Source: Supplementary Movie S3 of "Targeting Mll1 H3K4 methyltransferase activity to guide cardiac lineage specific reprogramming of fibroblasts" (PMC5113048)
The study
The authors transduce mouse embryonic fibroblasts with a retrovirus carrying three cardiac transcription factors, Mef2c, Gata4 and Tbx5 (MGT), to make induced cardiomyocyte-like cells. They test how the histone H3K4 methyltransferase Mll1 bears on this conversion, using MM408, a small molecule that disrupts the binding of Mll1 to WDR5.

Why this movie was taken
It is one of a pair (S3 and S4) made to assess the function of the cells about 4 weeks after reprogramming, with and without MM408. Live cultures are loaded with the calcium dye Rhod3 (shown red-orange, brighter when intracellular calcium rises). By the order of the other movies this is probably the MM408-treated culture (the paper used 17.5 µM), but the caption does not confirm it. Single panel, one colour, no labels. The file has 74 frames; frame interval and scale are not given. Not every cell in the dish is expected to be reprogrammed.

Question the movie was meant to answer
How does the intracellular calcium signal behave over time in these cells without external stimulation, and in which cells?

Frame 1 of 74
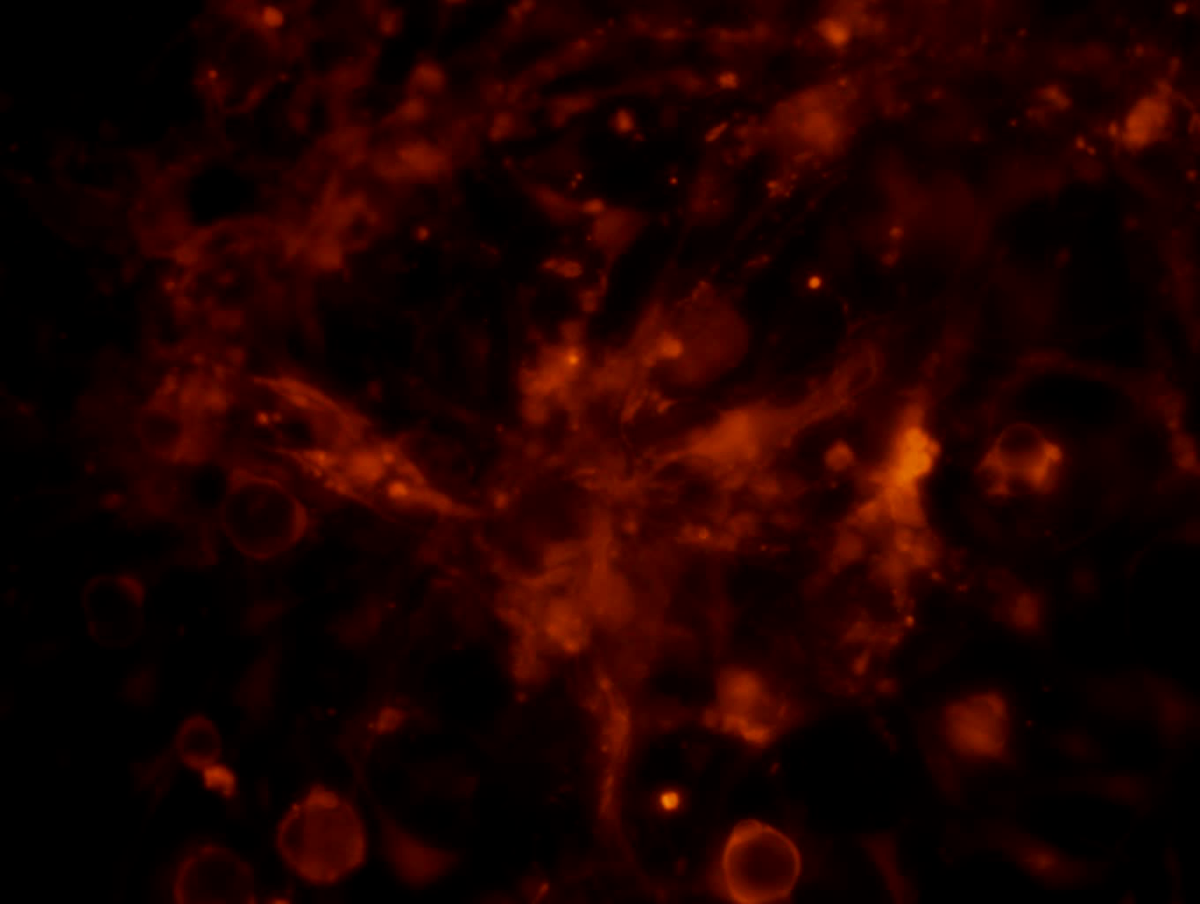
This is a mixed culture about four weeks after MGT transduction, in which fibroblasts that resisted conversion probably lie alongside cells that went part or all of the way to a cardiac state. In a working cardiomyocyte, depolarisation opens L-type calcium channels, the entering calcium triggers ryanodine receptors to empty the sarcoplasmic reticulum, and SERCA and the sodium-calcium exchanger then clear the cytosol. Spontaneous, repeated, cell-wide Rhod3 transients would therefore be compatible with a cell that has assembled much of this machinery and can trigger itself. They would not prove it, because non-muscle cells can also oscillate: many cultured mesenchymal stem cells do so spontaneously (PMC4203723).

At this moment the cells give only a snapshot, in which some may be resting and others already in mid-transient. Spread and spindle-shaped cells form a loose, overlapping network around the centre, and a few, including an elongated cell with a long process and its brighter neighbour, carry more Rhod3 signal than the rest. That could mean higher calcium, but also more dye uptake, a thicker cell body or dye held in organelles, and one frame cannot separate these. The small bright spots are probably compartmentalised dye or debris. The round bodies with bright rims and dark interiors may be vacuolated, lipid-filled or dying cells. Only a rise and fall within the same cell will show which cells are active.

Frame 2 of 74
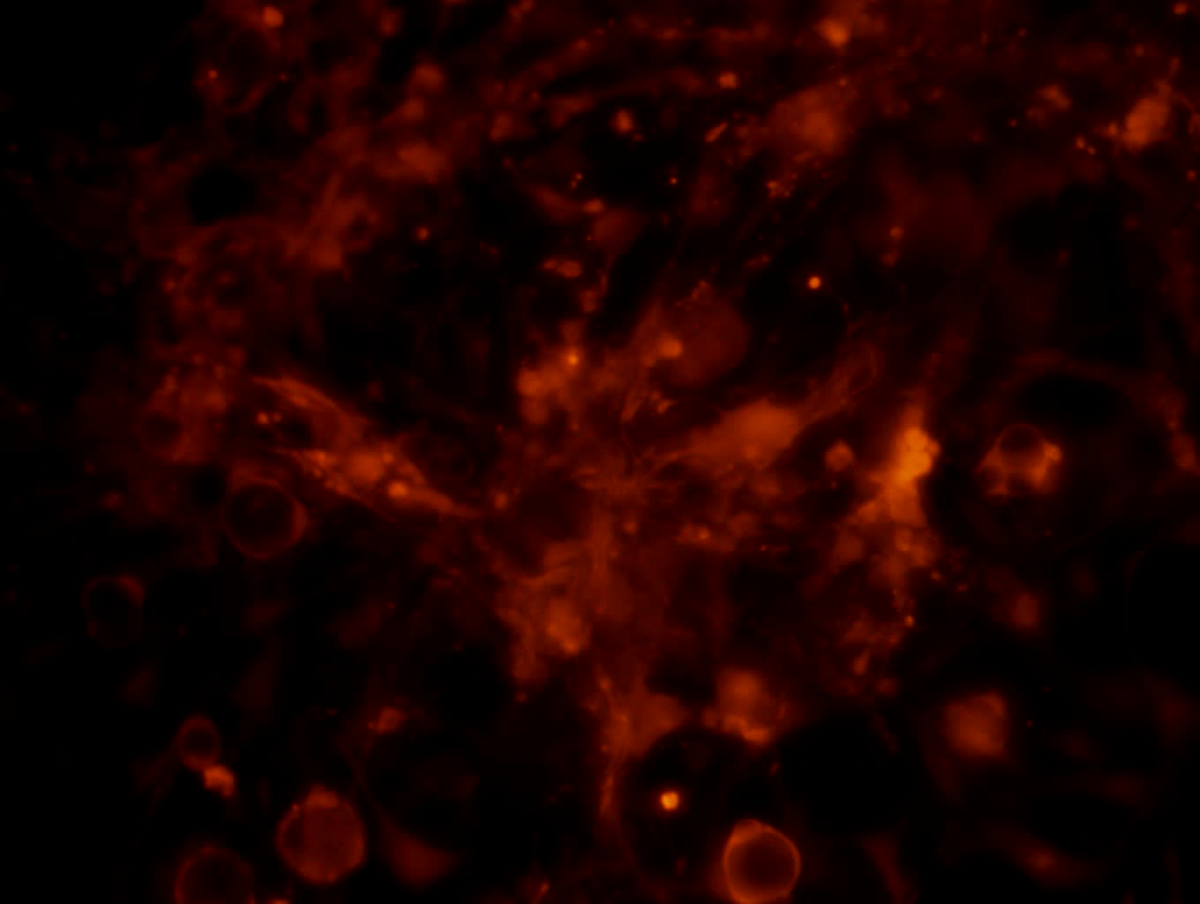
Individual cells are now changing their cytosolic calcium independently. Below the centre, a broad, roughly triangular cell beside the long vertical process was almost indistinguishable from background and now shows Rhod3 signal across its whole body, while the smooth cell body just above that process has dimmed. The elongated cell with the long process brightens modestly. Its brightest neighbour and the round bodies stay essentially the same, so a change in illumination or dye loading is unlikely.

The rise probably reflects calcium release from internal stores, perhaps triggered by entry through the membrane, and the fall reflects pumping by SERCA and extrusion. Opposite changes in adjacent cells argue against a single synchronous beat here, though a delayed spread between them remains possible. One rise cannot separate cardiac-type transients from fibroblast calcium signals; repetition would help. The cell that dimmed was probably already in mid-transient when the movie began.

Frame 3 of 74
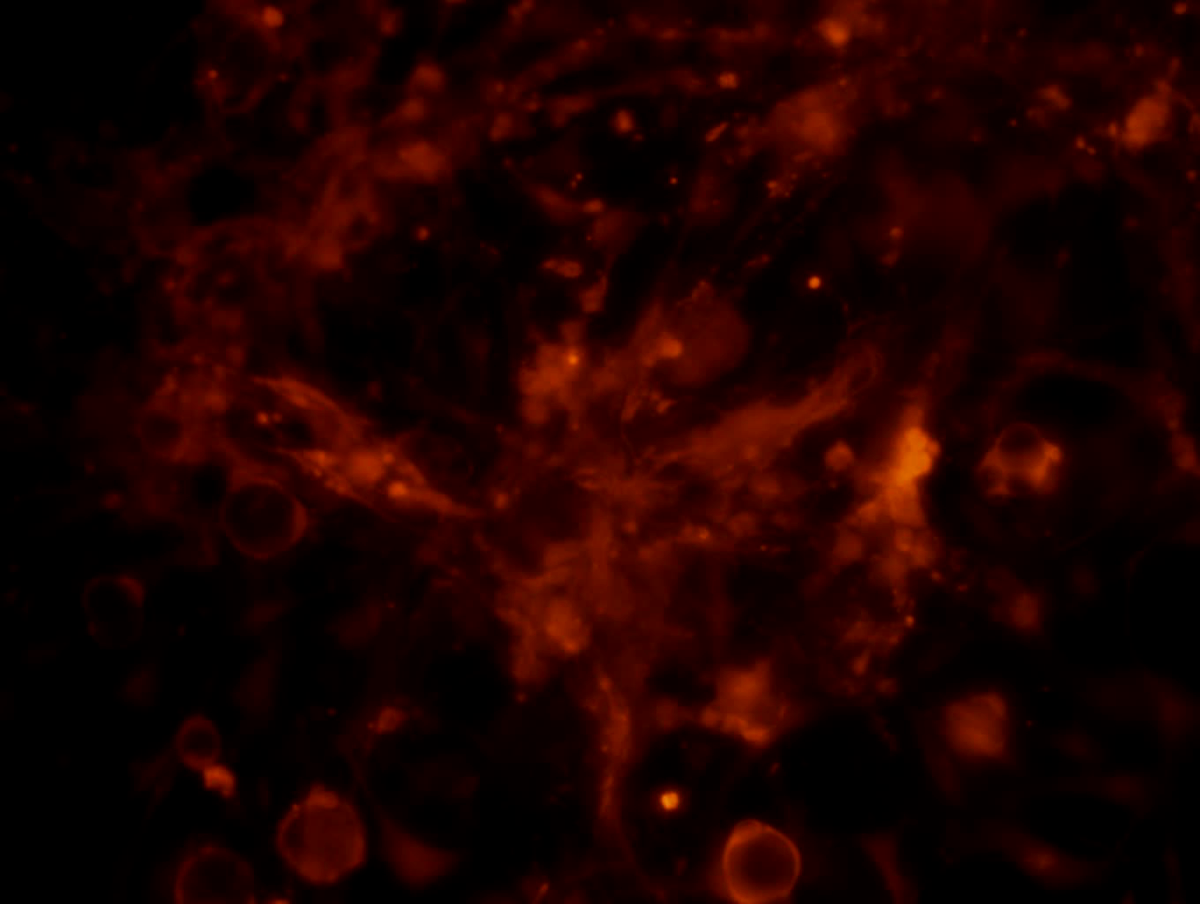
Two cells are now clearing the calcium they had raised. The triangular cell beside the vertical process, lit across its whole body one frame ago, has fallen back almost to background, completing one rise and fall. The broad body of the elongated cell has also dimmed, while its bright neighbour and the round bodies hold steady, so bleaching or a lamp change is unlikely. SERCA returning calcium to the stores, with extrusion across the membrane, probably drives both falls. With the frame interval unknown, their speed cannot be compared with cardiac kinetics.

In the elongated cell the long process now looks fuller as the body fades. Calcium may be spreading from body to process, but two overlapping cells firing at different times would look the same, so the earlier reading of a single elongated cell is uncertain. Both falls coincide, which hints at coupling, but one shared decline could be chance. Repeated transients in the same cells would be stronger evidence of spontaneous cardiac-like cycling.

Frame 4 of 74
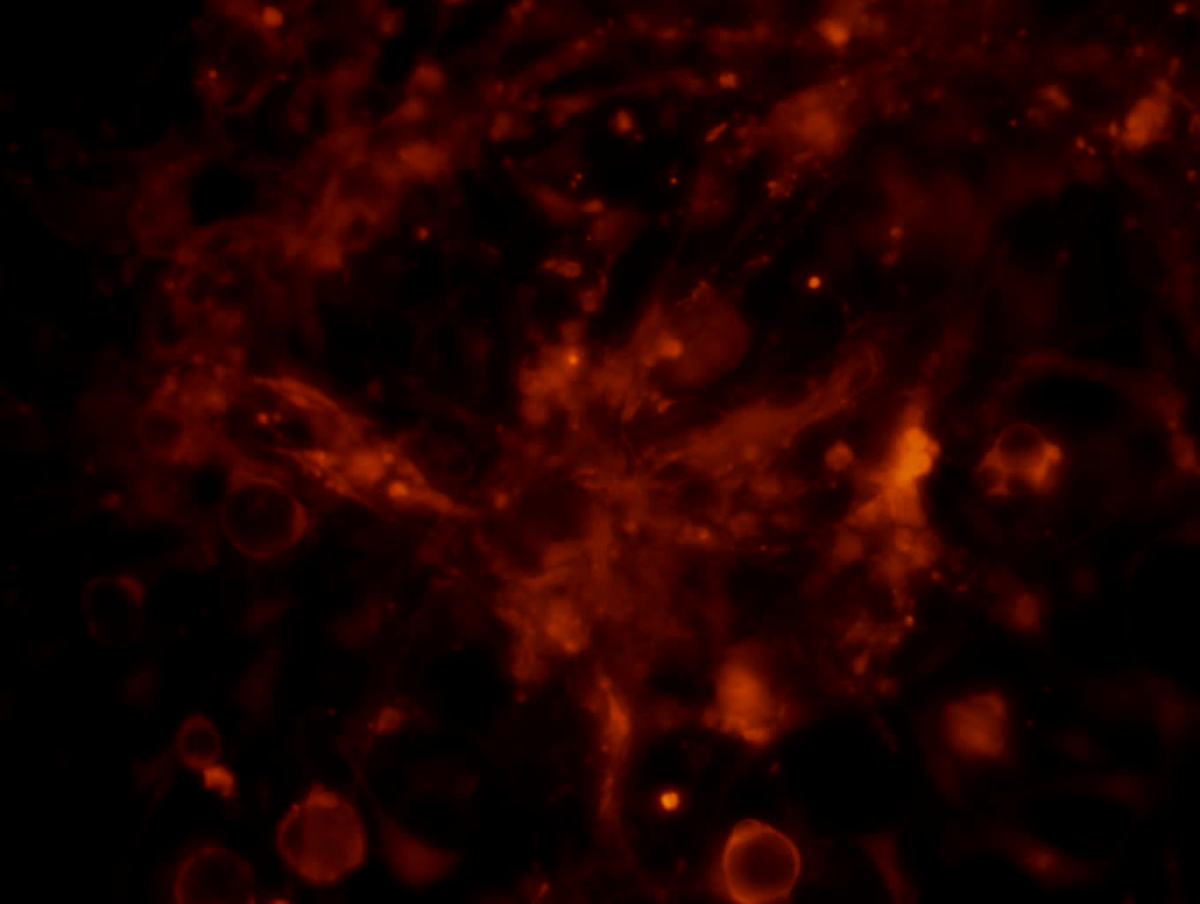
A compact structure to the right of the vertical process is now the most active one. Calcium rises at its base and across its upper part, so its lit outline changes from an angular shape with a shoulder on one side to a smooth, rounded dome, while the small bright granules along its lower edge stay in place. If troponin had let myosin shorten the cell, the granules should have been dragged along. They are not visibly displaced, so the new outline more probably shows calcium lighting up cytoplasm that was dim a frame ago. The shoulder and the dome light up one after the other, which could be calcium moving through one cell or separate cells lying over each other.

The upper part of the vertical process brightens slightly, while the elongated cell continues to dim a little, consistent with ongoing calcium clearance. The brightest neighbour and the round bodies are unchanged. Activity therefore still looks local and out of step between cells, with no culture-wide beat.

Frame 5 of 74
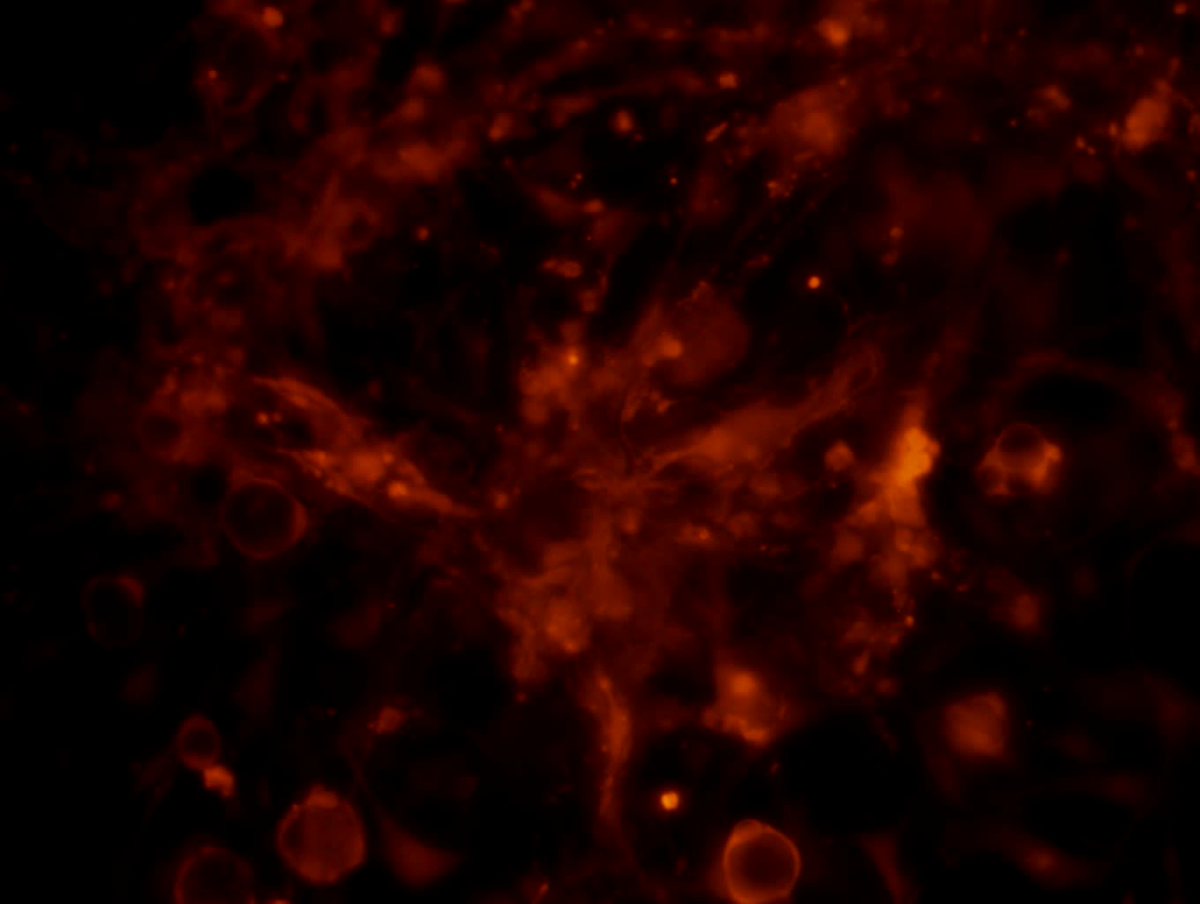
Calcium cycling is starting to repeat in the same cells. The elongated cell, which brightened and then dimmed over the earlier frames, is rising again, first at its pointed inner end and the adjoining part of its body; the rest of the body is still near its low. The smooth cell body just above the vertical process, which faded at frame 2, also stands out again. Refilled stores releasing calcium once more would explain both. One shared rise is weak evidence of coupling, since two cells could coincide by chance.

The compact structure right of the process has cleared part of its calcium: the dome has faded by about half, leaving an angular outline and a small round core that are still brighter than at the start. Its granules have not visibly moved, so the outline follows where calcium is high rather than a contraction and relaxation. The vertical process stays raised beside it. The brightest neighbour and round bodies remain unchanged from frame to frame, so fast cycling is confined to a subset of cells. Repetition favours spontaneous oscillation, but fibroblasts can also oscillate.

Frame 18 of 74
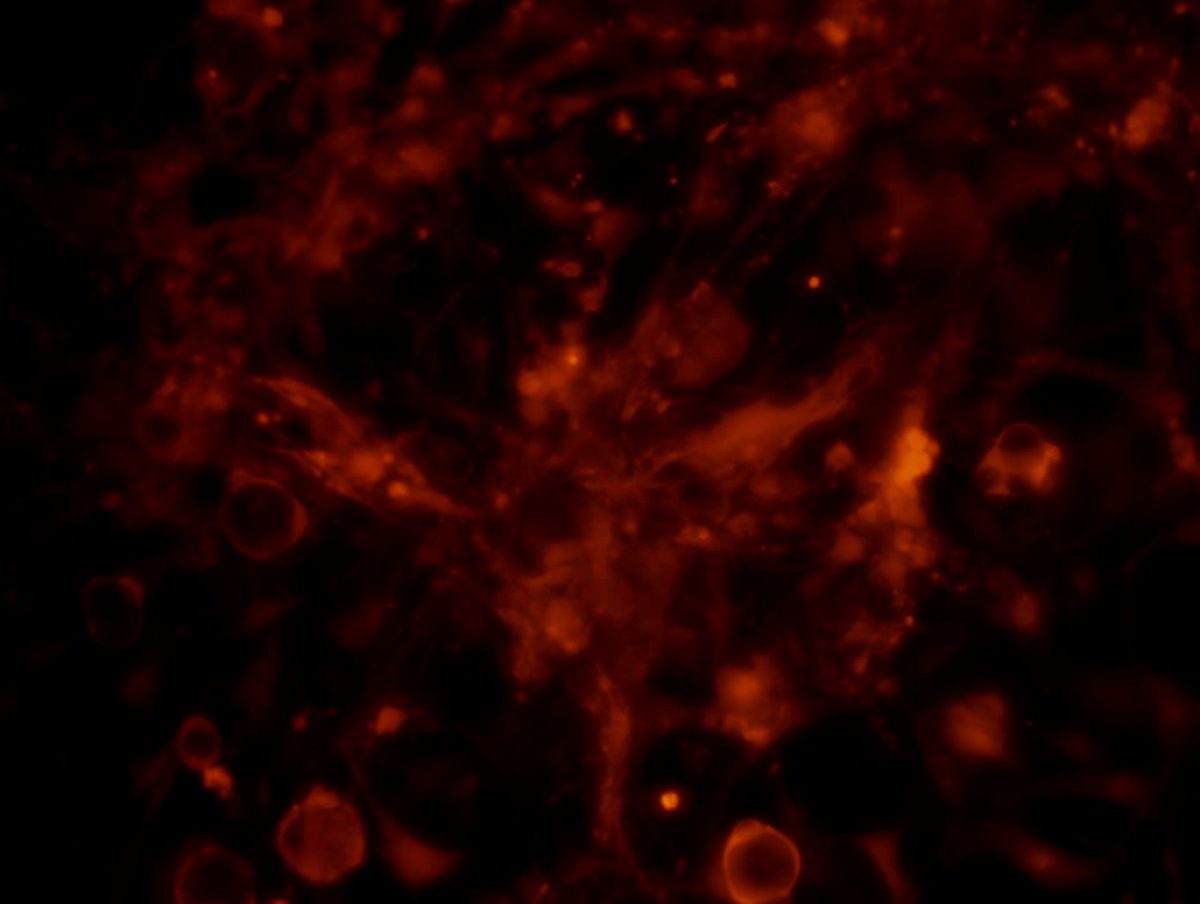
Calcium cycling is sustained without external stimulation, so stores must be refilling and releasing repeatedly. The elongated cell peaks at frames 6, 13 and 17, with a weaker rise near frame 10, so one cycle takes roughly four frames. By now its body is easing while the signal extends along its long outer process. That body-then-process order also held at frames 3 and 7, but at frame 12 the process brightened before the body. A wave that always runs outward therefore does not fit; two overlapping cells with different rhythms, or a wave whose origin shifts, are more likely.

The compact structure's round core gave a strong, one-frame flash at frame 6, together with the elongated cell, and its shoulder is lit now. The triangular cell fired again at frames 14 and 15 after a long silence, alongside one flare of the smooth cell. The smooth cell also fired around frames 6 and 10 without it, so the two are not locked together.

Cells far from the centre are active too: a spindle near the upper edge fires sparsely, and a cell in the left cluster fires every five or six frames. The brightest neighbour does not cycle but is fading slowly, and the round bodies are brightening slowly. Persistence fits pacemaker-like activity in partly converted cells, but does not exclude fibroblast oscillations.

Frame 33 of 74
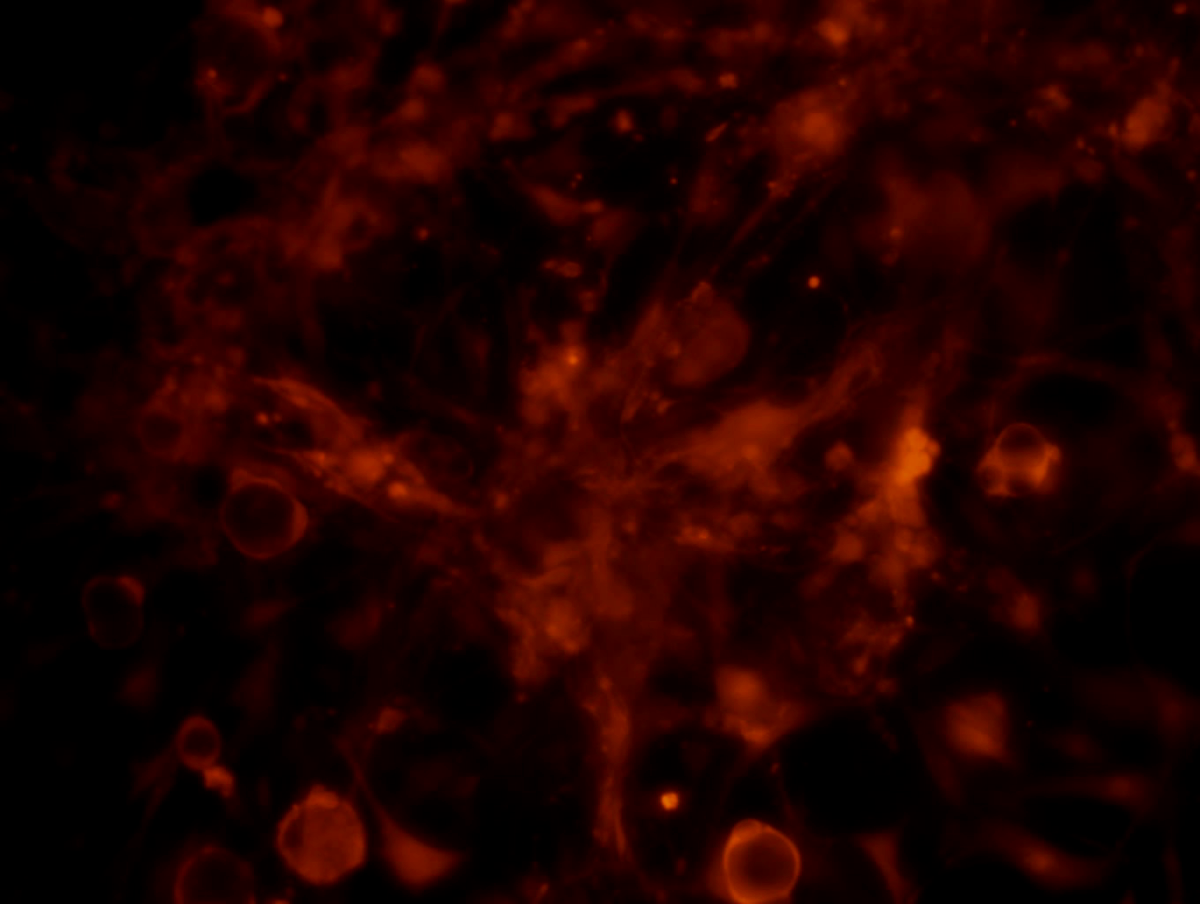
The cells that were cycling earlier are still cycling, with no obvious loss of strength, so their stores keep refilling and releasing calcium without external stimulation. The elongated cell peaks at frames 22, 25, 28 to 29 and 32. In the last cycle calcium rises first toward its inner end, next across its broad body, and is now easing, which suggests spread from the inner end. The outer process does not follow reliably: it is bright a frame before the body at frame 27 and together with it at frame 32. It therefore probably has its own timing, perhaps because it belongs to an overlapping cell.

A small cell tucked against the underside of the elongated body raised its calcium at frame 23 and held it for about six frames before clearing. Such a long plateau is unlike its neighbours' one- or two-frame spikes, and shows that different kinds of calcium signal lie side by side. Other cells beneath the body probably also help to make it look broader than its slender form at frame 18.

The smooth cell above the vertical process fires at frames 23, 26, 30 and 34, usually one or two frames after the elongated cell. That could be delayed coupling, but two cells with nearly the same period would stay in such an order for several cycles by chance. A spindle cell left of the centre fired once, around frames 24 to 27. The brightest neighbour keeps fading slowly and the round bodies keep brightening. Repetition fits self-paced cells, but calcium alone does not prove cardiac identity.

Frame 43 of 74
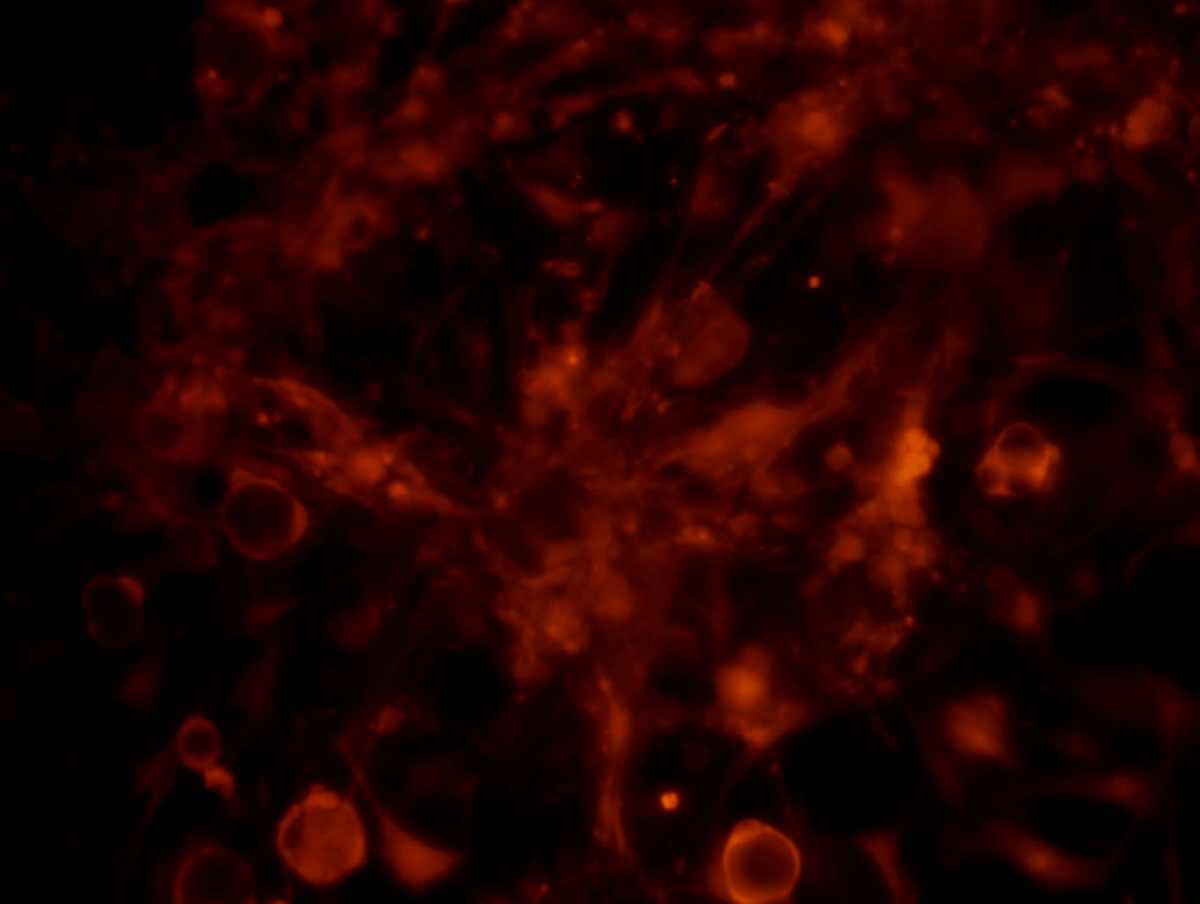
The active cells have not run down: stores still refill and release calcium unprompted. The elongated cell's rhythm is less even than before, with six frames between its peaks at 32 and 38 and four between 38 and 42. In the latest cycle its inner end rises first, at frame 41, the body brightens one frame later, and it is now easing, much as at frame 33. This repeat supports spread from near the inner end, although with only about four frames per cycle, coarse sampling could distort its apparent speed or direction.

The compact structure right of the vertical process lights up in parts: its base at frame 40, its round core in a strong flash at frame 41, and its upper right side now. This could be calcium travelling through one cell or several overlapping cells firing in turn. The core flash precedes the elongated body's peak by one frame here, but at frame 6 the two peaked together, and the dome's rise at frame 36 came two frames ahead. The delay is therefore not fixed, and coupling between them is not supported. The granules stay nearly fixed throughout, so this is a calcium signal without visible contraction.

The triangular cell fired once more, at frames 37 and 38. The brightest neighbour does not cycle and is still dimming gradually, while the round bodies brighten gradually. The persistent but uneven rhythm is compatible with partial cardiac conversion without proving it.

